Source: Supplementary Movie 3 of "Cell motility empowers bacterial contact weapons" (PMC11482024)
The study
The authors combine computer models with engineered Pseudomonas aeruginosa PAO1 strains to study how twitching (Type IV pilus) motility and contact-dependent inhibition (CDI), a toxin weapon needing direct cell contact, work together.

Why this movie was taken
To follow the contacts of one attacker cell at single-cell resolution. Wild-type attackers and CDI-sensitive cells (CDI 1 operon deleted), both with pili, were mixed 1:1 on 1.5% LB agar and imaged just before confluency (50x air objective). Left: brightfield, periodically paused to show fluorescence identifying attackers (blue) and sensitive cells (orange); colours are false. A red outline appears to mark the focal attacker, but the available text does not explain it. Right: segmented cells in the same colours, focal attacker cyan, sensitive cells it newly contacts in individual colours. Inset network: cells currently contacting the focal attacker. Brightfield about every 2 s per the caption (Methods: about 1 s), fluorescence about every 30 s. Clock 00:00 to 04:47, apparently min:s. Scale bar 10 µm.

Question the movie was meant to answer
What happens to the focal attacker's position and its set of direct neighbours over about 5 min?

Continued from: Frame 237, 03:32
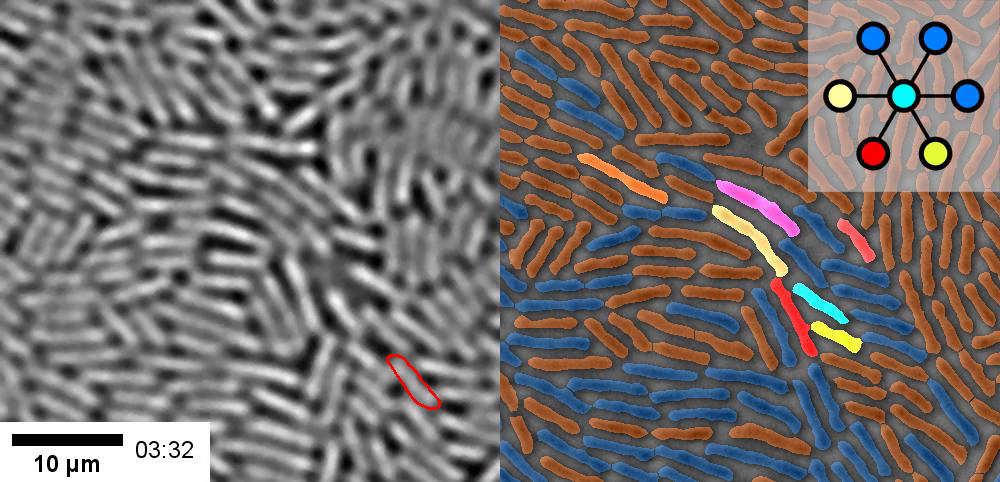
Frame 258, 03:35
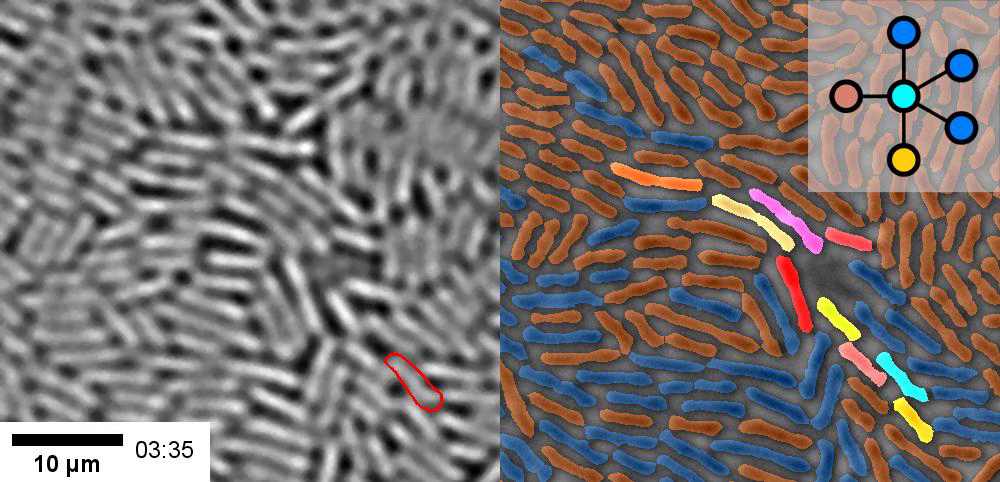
The focal attacker has replaced its entire set of sensitive neighbours. The map, refreshed at 03:33, shows three kin and two sensitive contacts, and both sensitive cells are new, raising the recorded tally from six to eight. The exchange belongs to the preceding 10 µm journey; the attacker has since barely moved.

Its three former targets stayed behind, shifting only about 2 µm, so here the attacker's own travel, more than theirs, broke the contacts. The steep sensitive rod is among them, confirming the loss I suspected at 03:32. One new target now meets the attacker's front pole and the other lies beside its rear flank, while kin line the opposite side.

The space near its former position contains almost no labelled cells, so it is a real opening, not just a focus effect. Kin around it have probably moved forward too, suggesting a loosely shared advance. The abandoned targets remain rod-shaped and labelled, which leaves toxin delivery unresolved.

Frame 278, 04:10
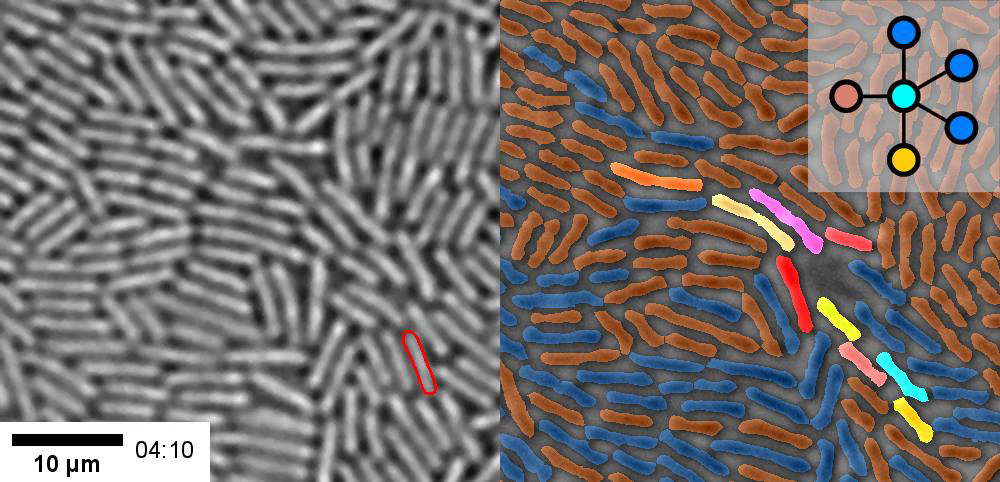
The focal attacker stops advancing and backs up, the first clear retreat in this sequence. It slips nearly 2 µm, rear pole first, by 03:47, near 0.15 µm per second. It then shifts about 1 µm sideways with little further retreat, steepening by roughly 20 degrees by 04:10. *P. aeruginosa* is known to reverse by switching which pole's pili are active (PMC10519157), so this may be a weak reversal. Pressure from cells ahead, with less resistance behind, could do the same, and some rods beside it shift about 0.5 to 0.8 µm the same way, so part of the retreat is shared.

The opening near its former position closes as rods from the curved group slide in and others reorient. Steep rods reach the attacker's rear pole around 03:53 to 03:58, which probably blocks further retreat. Rods along its flank steepen with it, so the turn is at least partly shared.

Abandoned targets bordered that opening, so the refilling may bring some back toward the attacker. The contact map still dates from 03:33, leaving re-encounters and loss of the front-pole target untested.

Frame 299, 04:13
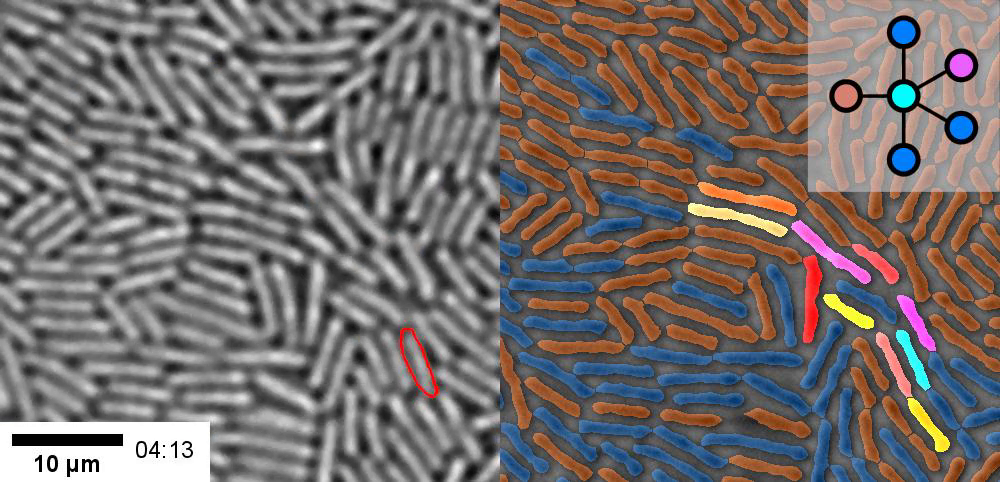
The focal attacker's retreat has traded one target for another, much as its advances did. The map refreshed at 04:12 still shows three kin and two sensitive contacts, but one sensitive cell is new, raising the tally to nine. The attacker has barely moved since 04:10, so the exchange built up over the previous 39 seconds.

The front-pole target is lost, because the attacker backed up while that cell moved about 1.5 µm away. The new target lies against the attacker's rear flank, and is probably one of the steep rods that arrived there before 04:00. The retained sensitive neighbour shifted about 3 µm and steepened to lie along the attacker's flank, supporting the shared turn and probably giving CdiA more surface to work across.

Several abandoned targets moved toward the attacker as the opening filled: its first sensitive neighbour by about 3 µm, another by nearly 5 µm, and the one left behind near the original kin patch by almost 9 µm. They now form a curved file behind it, but none regained contact in this map. Incoming cells thus supplied a fresh target rather than the re-encounter I considered possible. Toxin delivery remains unseen.

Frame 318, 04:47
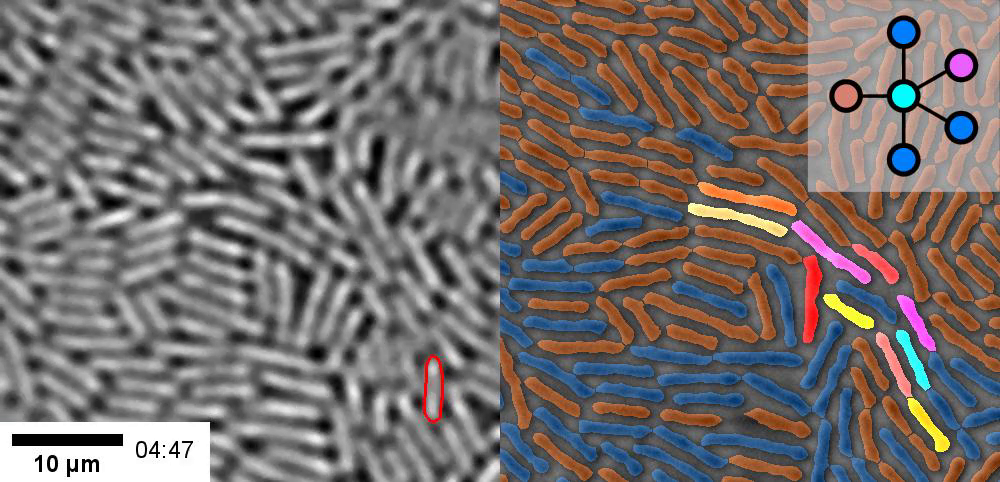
The focal attacker abandons its retreat and moves forward again, regaining about 2.7 µm in 34 seconds, slightly more than it had given up. It advances roughly 1.6 µm by 04:24, near 0.15 µm per second, then almost stalls until 04:45. In the final step it gains a little under 1 µm and swings about 15 degrees to lie nearly vertical. Rods across the field shift together there, so that move probably spans more time than the clock shows. So brief a retreat may reflect pilus activity switching between poles, but shifting pressure from neighbours would also fit.

Behind it, steep rods splay around a widening gap, and tilted rods then pack into the fan, so local rearrangement probably changes the forces on the attacker. Low-contrast patches, including one beside it, appear as focus drifts and should not be read as lysis.

The attacker is heading toward its lost front-pole target, making a re-encounter possible. The map still dates from 04:12, however, leaving the tally at nine sensitive cells. Over nearly five minutes, movement by the attacker and its neighbours has repeatedly renewed who lies within CdiA's reach, though toxin delivery was never visible.

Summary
Pili-bearing *P. aeruginosa* attackers intoxicate only cells they touch, because CdiA acts by direct contact; sensitive cells here lack both the weapon and its immunity. Movement therefore sets which victims a short-range weapon can reach. The focal attacker began at the edge of a kin patch (00:00), touching three kin and one sensitive cell. It mostly crept at 0.1 to 0.3 µm per second, with stalls and a few faster steps: early runs to 01:16, a jam to about 02:05, an escape while turning (02:05–02:20), and a nearly 10 µm trip by 03:32. It then backed up almost 2 µm, partly with its neighbours, and advanced again by 04:47. Its largest apparent jumps fall beside the fluorescence pauses, where the whole field jumps too, so they are not good evidence of bursts. Neighbours also slid, rotated and sometimes overtook it, so contacts were gained, lost and once regained (02:22). This fits twitching, with pushing or carriage probably contributing. Recorded sensitive contacts rose from one to nine, yet no map showed more than three at once. Contacted cells remained rod-shaped, and toxin delivery was never visible.

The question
The focal attacker ended about 40 µm from its start, roughly six body lengths away, and repeatedly exchanged its neighbours. Successive maps (00:00, 00:34, 01:09, 01:46, 02:22, 02:59, 03:33, 04:12) recorded nine different sensitive cells, with one to three touching at any time alongside two to four kin. The clearest exchange is 02:59 to 03:33, when all three sensitive contacts were replaced. The movie answers clearly for this cell's position and sampled sensitive contacts, but only partly for its full neighbour set: maps come about every 35 seconds and kin are not individually identified. One cell without a pilus-deficient control cannot prove that its pili caused the turnover, or that contacts killed.

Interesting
First, contact loss seems to depend on travelling about one body length. In the three intervals between maps when the attacker moved 7 to 10 µm, none of its six sensitive contacts survived; in the four when it moved 2 to 5 µm, six of eight did. Short moves mostly slide it along the same neighbours. I am fairly sure of the counts, but they come from one cell. Contact lifetimes against displacement for many attackers, with and without pili, would test this.

Second, the attacker travels in a narrow stream. Rods within about 3 µm of its track moved a net 14 µm or so along its direction, and about 8 µm even when it was elsewhere, while rods more than about 5 µm away moved under 2 µm. Its first sensitive target also travelled about 27 µm the same way, and by 04:12 most of the earlier targets lay in a file behind it. Both strains may share a lane between more static groups, making escape and re-encounter depend on collective flow. I am fairly sure of the uneven movement. Velocity maps and mixtures in which only one strain has pili would separate the contributions.

Third, every map includes at least two immune kin. Kin may occupy contact surface and limit simultaneous attacks, although this could reflect one local patch. Confidence is low; many tracked attackers, varied mixing ratios and an intoxication reporter would test it.

